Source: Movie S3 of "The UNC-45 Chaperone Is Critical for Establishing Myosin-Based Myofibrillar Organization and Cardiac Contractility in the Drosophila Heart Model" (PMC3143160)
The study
UNC-45 is a chaperone for muscle myosin. The authors lower it in the fly heart by RNAi, film beating hearts in opened (semi-intact) flies with a high-speed camera, and measure heart size, beat intervals, rhythm and contractility.

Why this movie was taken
The fly heart is remodelled during metamorphosis, so the authors varied when knockdown began. The heart driver TinCΔ4-Gal4 drives unc-45 RNAi and is held off by temperature-sensitive Gal80 until flies are moved from 25°C to 29°C. Two clips of about 10 s each play one after the other, both from 1-week-old adults. The first, labelled "unc-45 KD before metamorphosis", had knockdown started in late third-instar larvae; the second, labelled "unc-45 KD after metamorphosis", in young adults. There is no control clip. Images are greyscale, with no fluorescent marker described. Each clip has its own 100 µm scale bar; no clock is printed.

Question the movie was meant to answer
How do the width, wall movement and beating rhythm of the adult heart compare between the two knockdown timings?

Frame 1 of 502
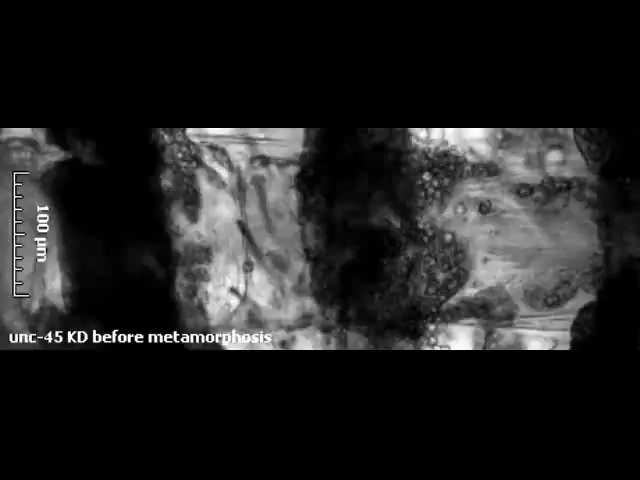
This is the adult fly heart, a muscular tube running along the dorsal abdomen, exposed in an opened fly and seen here in windows between broad dark bands, probably pigmented dorsal cuticle. Paired cardiomyocytes form its wall. Their mostly circumferential myofibrils squeeze the lumen in each myogenic beat and propel hemolymph, and the wall then relaxes and refills. In the clearest window the tube appears as a pale, faintly streaked band. Its edges are hard to place: the flanking cells leave about 65–70 µm between their inner faces and lie almost 90 µm apart centre to centre. The streaks along its length may be fibres of the ventral longitudinal muscle layer. Vesicle-filled tissue beside it looks like fat body, and some rounded cells along the margins are probably pericardial cells.

UNC-45 helps myosin heads fold, so thick filaments, and therefore force, depend on it. At metamorphosis most of the larval heart is broken down and the former aorta becomes the adult heart (PMC10744189), with new myofibrils. Knockdown begun in late larvae therefore tests UNC-45 during that construction as well as afterwards, while adult knockdown tests maintenance.

This heart lacked normal UNC-45 through remodelling, yet a tube is present. The apparently wide lumen would fit weak walls, but one frame cannot distinguish diastole from permanent dilation, nor show whether the heart beats.

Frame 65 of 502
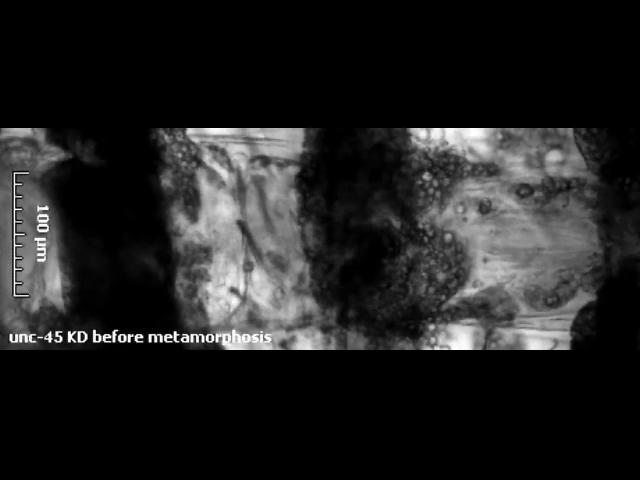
The heart beats briskly, with six contractions over this stretch of about 2.6 s (25 frames per second if the two 10 s clips share the frames evenly). Each time, the cardiomyocytes shorten on both sides together: the probable pericardial cells are drawn toward the midline, oblique creases form along the tube margins, and everything springs back. A whole beat lasts only about 0.16–0.2 s, shorter than the 0.2–0.28 s contraction reported for young wild-type hearts in this preparation (PMC5459509). Beats follow one another after 0.36–0.52 s, the closest ones last, so pacing is quick and without long pauses.

Enough working myosin was therefore built during remodelling, despite the knockdown, to shorten the wall at every excitation. The squeeze leaves a broad lumen between the creases, and the tube is back at its wide resting width by this frame, which fits a dilated heart with limited shortening. In the neighbouring window the tissue at both margins is pulled inward in the same beats but only by a few micrometres, so contraction is not confined to one segment.

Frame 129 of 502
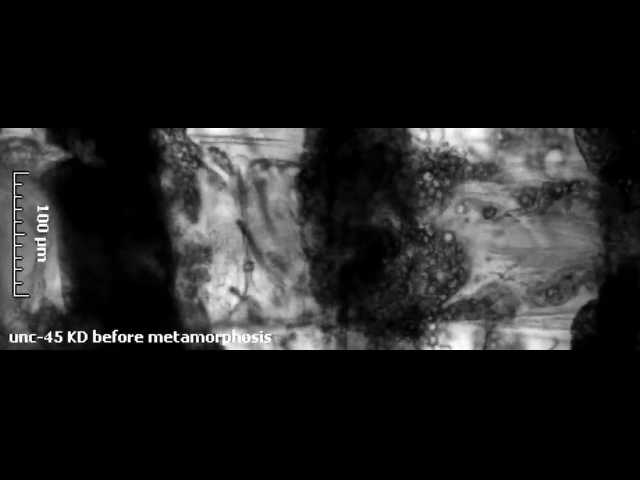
The heart keeps beating quickly, with six more complete contractions and a seventh under way in this frame. The intervals run from 0.36 to 0.48 s, so the rate stays between two and three beats per second with small beat-to-beat variation. In the clearest window each squeeze draws opposite probable pericardial cells from nearly 90 µm apart to about 73 µm, with small creases along the tube margins, and they spring back almost at once. This is active shortening followed by elastic recoil, not drift, since the fat body beside the tube stays put.

Every squeeze is nearly as deep as the last, so excitation reaches this segment each time and the force it evokes is reproducible. About 50 µm still separates the marginal creases at the peak, so the wall does not close the tube; that fits dilation and incomplete systole, though a control would be needed to say how abnormal it is.

In the neighbouring window the margins move in the same beats, by only about 2–4 µm on each side, and no more than about one frame earlier. Excitation is therefore spreading along the tube, while shortening there looks weaker or is poorly seen.

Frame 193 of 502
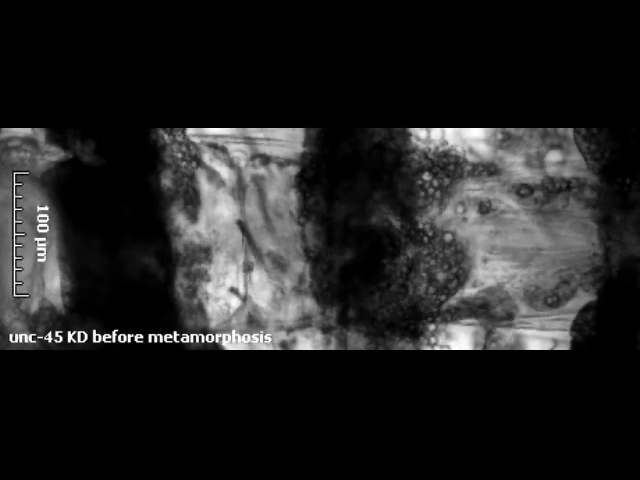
The cardiomyocytes let go of the squeeze within about 0.1 s, and the heart goes on to beat five more times before this frame, which catches it at rest. The probable pericardial cells on either side spring outward by about 8 µm each after every beat, the marginal creases smooth out, and the wall returns to the same resting width. Intervals run from 0.52 s down to 0.40 s, so the rhythm continues without a dropped beat or a long diastole.

Relaxation is prompt and complete. Calcium is probably cleared from the cytoplasm fast enough for this rate, letting myosin detach while stretched matrix and suspending alary muscles pull the tube open. A sustained contracture is unlikely, and the wide resting tube supports dilation, although without a control its size cannot be judged.

The wall spends only about 0.2–0.35 s fully relaxed between beats, and each contraction is brief. The limited squeeze is therefore not explained by missing excitation; too few working thick filaments, or too short an active period, are the likelier reasons.

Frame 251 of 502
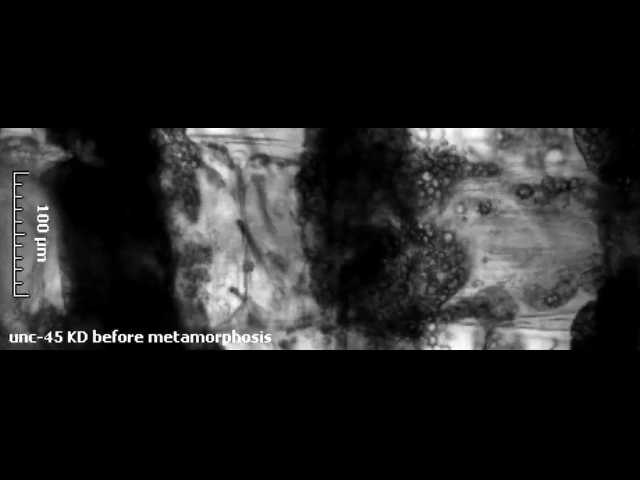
The heart beats six more times, at nearly even intervals of 0.40–0.44 s, and is relaxed again in this frame. In the clearest window the probable pericardial cells are pulled in and released as before, at the same depth, while the margins of the neighbouring window are tugged at the same moments. The thin strands crossing that window's centre, probably tracheal branches or fibres, stay still because they lie over the middle of the tube, where inward pulls from the two sides cancel.

If the two clips share the frames evenly, this ends the first one. It contained 24 contractions in about 10 s, at a mean interval of 0.42 s that varied by only about 0.05 s. Wild-type hearts in this preparation typically beat regularly at 1–3 per second (PMC5459509), so this pacing is fairly regular and at the fast end of normal. What looks affected in this fly is the mechanical side: a wide tube that shortens only briefly and stays broad at peak systole. That is where poor myosin folding should act most directly, though one fly without a control cannot prove it.

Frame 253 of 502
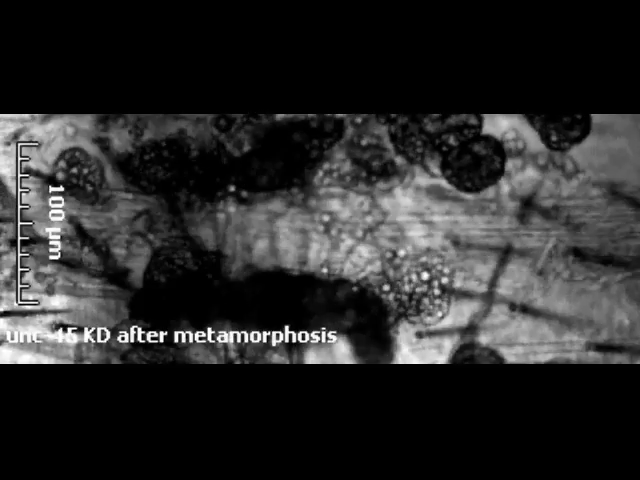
The movie has moved to a second animal, so the difference between hearts is a change of fly and not a response. This heart completed metamorphosis with normal unc-45 expression and lost it only as an adult, so its cardiomyocytes should have built their myofibrils with the chaperone present.

The wall is already moving. Within one frame step, about 0.04 s, tissue on opposite sides of the narrow middle segment separates by roughly 4–5 µm, while nearby fat body and attached droplets are pulled about 4 µm along the tube. Tissue farther along shifts less, so this is local pulling, not stage drift. The outward motion fits relaxation after a squeeze, though one step cannot establish a full beat.

The visible channel here is about 50 µm wide by this clip's own scale bar, apparently narrower than the first heart, but fat body overlaps its margins. Faint crosswise bands are probably circumferential myofibrils, with lengthwise ventral muscle fibres farther along. Rhythm remains to be seen.

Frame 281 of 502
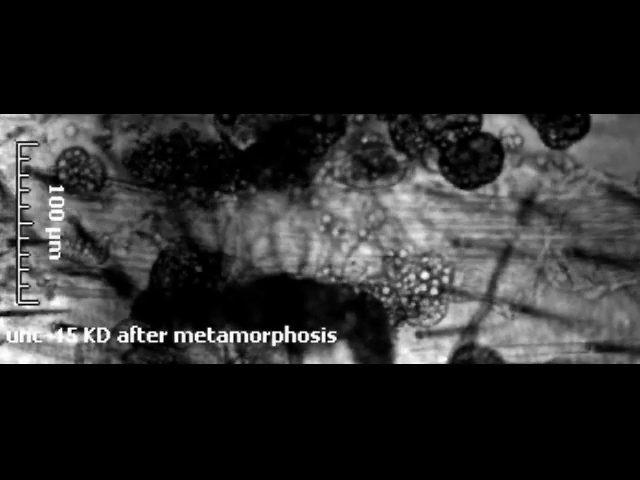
The heart finishes relaxing, rests in diastole, and starts another beat by this frame. Within about 0.2 s of the previous frame, fat body and pigmented tissue along the narrow segment move a further 1–3 µm outward and about 2 µm along the tube. Everything then holds nearly still for about 0.8 s. This supports my reading of the first motion as the end of a squeeze: cardiomyocytes release tension as calcium falls, and the stretched wall and its attachments recoil.

At the end, the lengthwise fibres and a dark, probably tracheal, strand farther along the tube begin to shift over roughly 0.1 s while the narrow segment barely changes. Excitation may be reaching that stretch first, but the direction of wall movement there is unclear.

The pause is already about twice as long as any interval in the first heart, which beat every 0.36–0.52 s, so pacing is slower here. One interval cannot establish regularity, and the resting channel, about 52 µm, remains partly hidden by fat body.

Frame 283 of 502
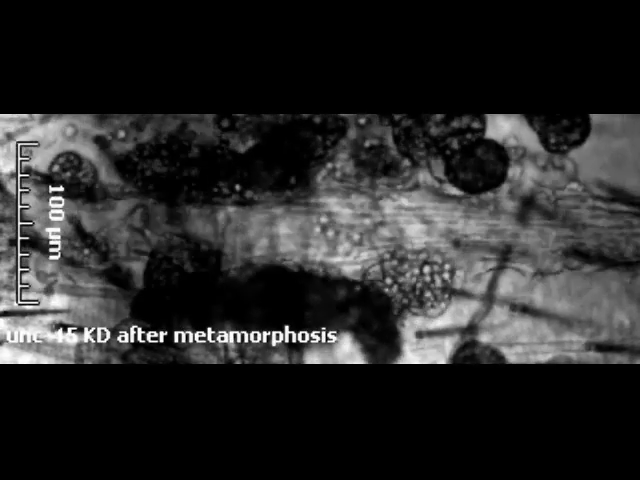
The heart now beats clearly: its cardiomyocytes contract together and draw the narrow segment inward from both sides, confirming that the small shifts in the last frame were the start of systole. Fat body and pigmented tissue along the margins close the visible channel from about 52 to 43 µm within roughly 0.08 s, with more than half of that in the first 0.04 s. Lengthwise creases appear along the edges, as expected when a shortening circular wall folds its outer layers. Rounded cells attached beside the tube are also pulled a few micrometres along it.

Such fast, two-sided shortening means that a week of adult knockdown has left enough working myosin for force, probably because thick filaments built earlier persist. The true lumen is partly hidden, so this is not a measured fractional shortening.

The squeeze comes about 1.2 s after the previous relaxation was under way. That is between two and three times the first heart's beat interval, so if this pacing continues the adult-onset heart is the slower of the two.

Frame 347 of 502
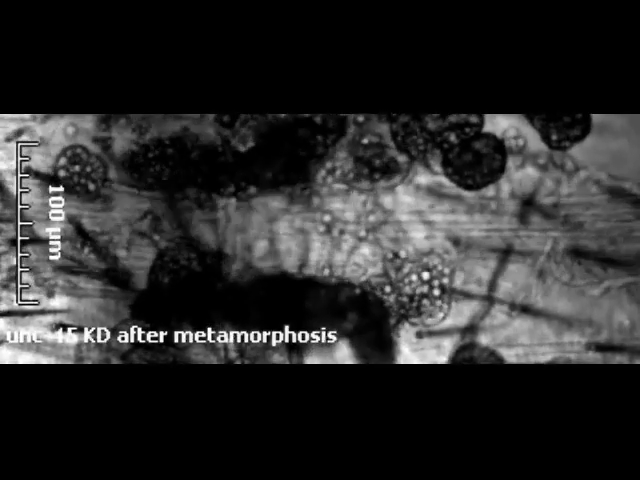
The heart completes its squeeze and rests for about 1 s, then breaks into a burst: four contractions within about 1 s, the first three so close that the wall cannot reopen fully between them. The cardiomyocytes close the visible channel to about 36 µm, let it out to about 47, squeeze again, let it out only to about 40 and squeeze a third time. The wall then returns to about 51 µm for barely 0.1 s before the fourth squeeze, and it has nearly relaxed again by this frame. The peaks are roughly 0.2–0.4 s apart, against about 1.4 s between the previous beat and the burst.

Each new contraction thus begins while calcium and tension from the last are still falling, so the squeezes partly fuse. Their peaks are no deeper than that of the single beat, so a lone beat already produces close to the maximum shortening seen here. The most likely cause is repeated firing of the pacemaker or repeated excitation of the wall; in fly hearts lacking certain potassium channels, bursts of action potentials match such contractions one for one (PMC5459509), but nothing here reports voltage.

The rhythm of this heart is therefore irregular, unlike the first heart's, while its force and its eventual full re-expansion look preserved.

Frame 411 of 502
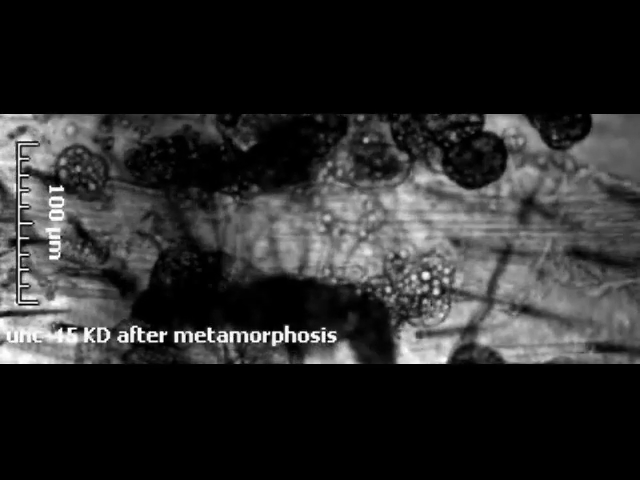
The heart returns from its burst to separate beats: after about 1 s of diastole the cardiomyocytes squeeze once, rest for about 0.7 s, squeeze again, and by this frame are relaxed. In both beats the margins close from about 52 to 36 µm and rounded cells beside the tube are pulled a few micrometres along it. The wall is back near resting width about 0.4 s after each contraction begins. In the seconds around the burst the depth has not changed, so it did not leave the wall fatigued or held partly shut.

Similar depth and full re-expansion suggest stable myosin-driven force and dependable calcium removal, though the wall is only partly seen. The beats follow their predecessors by about 1.4 and 1.1 s. With the burst just before, pacing is uneven, alternating between slow single beats and rapid firing, rather than a steady rhythm near one per second.

The lengthwise fibres farther along start to shift in the same frame as the narrow segment or at most one frame ahead. Any lead of that stretch is therefore too short here to support a direction of spread.

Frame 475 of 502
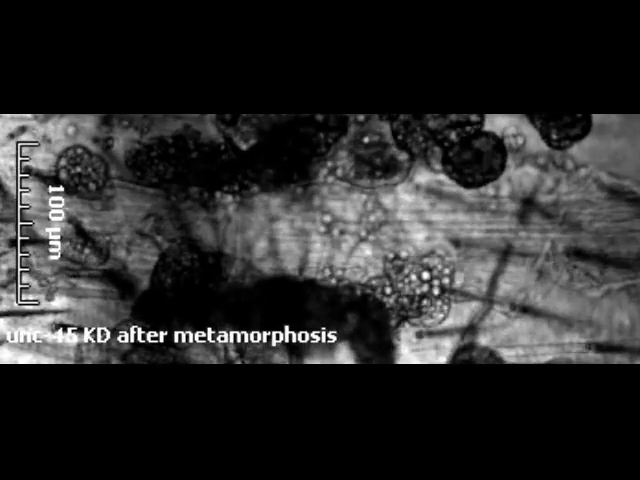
The heart gives two full squeezes, about 1.4 s apart, and is relaxed again in this frame. Each time the cardiomyocytes pull both margins in from about 52 to 36–38 µm, lengthwise creases form along the edges, and rounded cells beside the tube are carried a few micrometres along it. The wall and its attachments are back in place about 0.4 s after each contraction begins. This depth matches the earlier squeezes, so force shows no obvious decline in this clip. Probably enough thick filaments assembled before knockdown still work after a week.

Between the two squeezes, the lengthwise fibres over the narrow segment look sharper and stay that way for about 1 s without the margins moving in. That is too prolonged for a beat, and probably reflects a small change in wall position or focus in which the heart settles until the next contraction resets it.

The first squeeze follows the last beat by about 0.9 s and the second comes after about 1.4 s, so single beats remain slow and unevenly spaced, but there is no rest of several seconds.

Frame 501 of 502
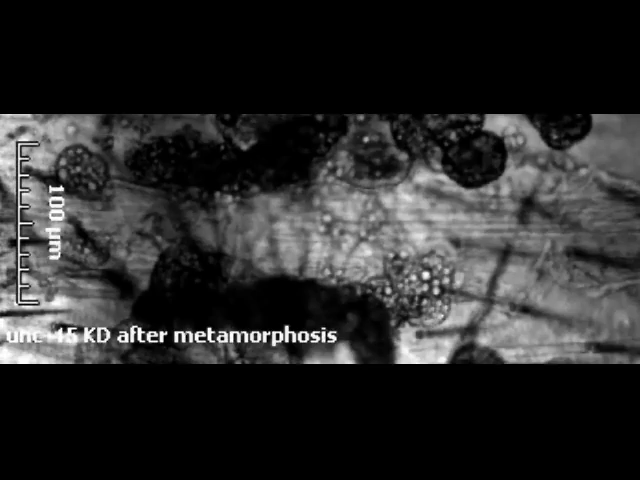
The heart beats once more, then rests to the end of the clip. The lengthwise fibres and the tissue beside the tube shift first, and about 0.2 s later the cardiomyocytes have narrowed the visible channel from about 52 to 37 µm, with marginal creases, and pulled the rounded, probably pericardial, cell several micrometres along the tube. Within another 0.16 s the margins are almost fully back, so calcium removal and recoil are probably still quick, and the depth matches earlier squeezes.

This squeeze follows the last by only about 0.8 s, so the spacing has again changed. In about 10 s this heart made ten contractions, partly fused in the burst, with peak-to-peak gaps from about 0.2 to 1.4 s.

This heart therefore looks narrower and squeezes more visibly than the pre-metamorphosis knockdown, consistent with UNC-45 mattering most for wall strength while adult myofibrils are built. Its rhythm points the other way: it beats less than half as often and much less evenly than that heart's steady 0.42 s cycle. Adult knockdown is thus not shown to be harmless, and one fly each without a control cannot say whether the timing caused the rhythm difference.

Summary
The fly heart is a muscular tube. Pacemaker activity triggers its cardiomyocytes, their myosin squeezes the lumen, and relaxation with elastic recoil refills it. UNC-45 helps that myosin fold.

Times assume two equal 10 s clips. The first heart, knocked down before metamorphosis, contracted 24 times, every 0.42 s on average (0.36–0.52 s), with no long rest. Each contraction lasted only about 0.16–0.2 s, drew flanking cells from nearly 90 to about 73 µm apart, and released at once.

The second heart, knocked down as an adult, was finishing relaxation as its clip began. It then squeezed near 1.4 s, fired a partly fused burst (2.7, 3.0, 3.2 s) and a fourth squeeze at 3.6 s, then beat singly near 5.0, 6.1, 7.0, 8.5 and 9.3 s. Each squeeze took the visible channel from about 52 to 36–38 µm and, outside the burst, the wall re-expanded within about 0.4 s of starting to contract.

Both hearts kept working myosin and could relax.

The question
Largely answered for these two flies. Width: the earlier-knockdown heart looks wider, roughly 65–70 µm between flanking cells at rest against about 52 µm of visible channel; at peak systole about 50 µm lies between its wall creases against 30–40 µm in the adult knockdown (frames 69, 286). Wall movement: squeezes are briefer and look shallower in the earlier knockdown, roughly a fifth to a quarter against three tenths, though the markers differ. Rhythm goes the other way: the earlier-knockdown heart is fast and fairly regular (24 beats), the adult-knockdown heart slower and irregular (10 contractions, gaps of 0.2–1.4 s, one burst at frames 317–345). For scale, the control adult in Movie S1 beat regularly every 0.56–0.76 s and closed its channel from about 55 to 34 µm. Hidden edges, possibly different segments, one fly per timing and no control in this movie limit this. It supports a greater need for UNC-45 in wall width and strength during remodelling, but not that adult loss is harmless to rhythm.

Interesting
1. The adult-knockdown heart fired contractions too close together to relax between (frames 317–333). Repeated pacemaker firing or re-excitation could do this; bursts of action potentials cause such contractions in potassium-channel mutants (PMC5459509). Confidence that the burst occurred is high, in its cause low. Record voltage with wall motion, in many flies and matched controls.

2. The early-knockdown heart kept quick, even pacing with brief, limited shortening. Loss of myosin function may weaken and shorten each beat without disturbing the pacemaker, or fast beating may compensate. Confidence is low to moderate; pace both hearts electrically at one rate and compare shortening.

3. In the early-knockdown heart, the margins of the neighbouring window moved in the same beats, within about one frame, but by only 2–4 µm a side. Conduction therefore reaches it, and weaker shortening may reflect patchy myofibril loss or poor visibility. In the adult-knockdown heart, one beat began in the stretch farther along about 0.1 s before the narrow segment (frames 278–282), but later beats led by one frame at most. Confidence is low; film the whole tube with a cardiomyocyte GCaMP, then stain the same heart for myosin and actin.

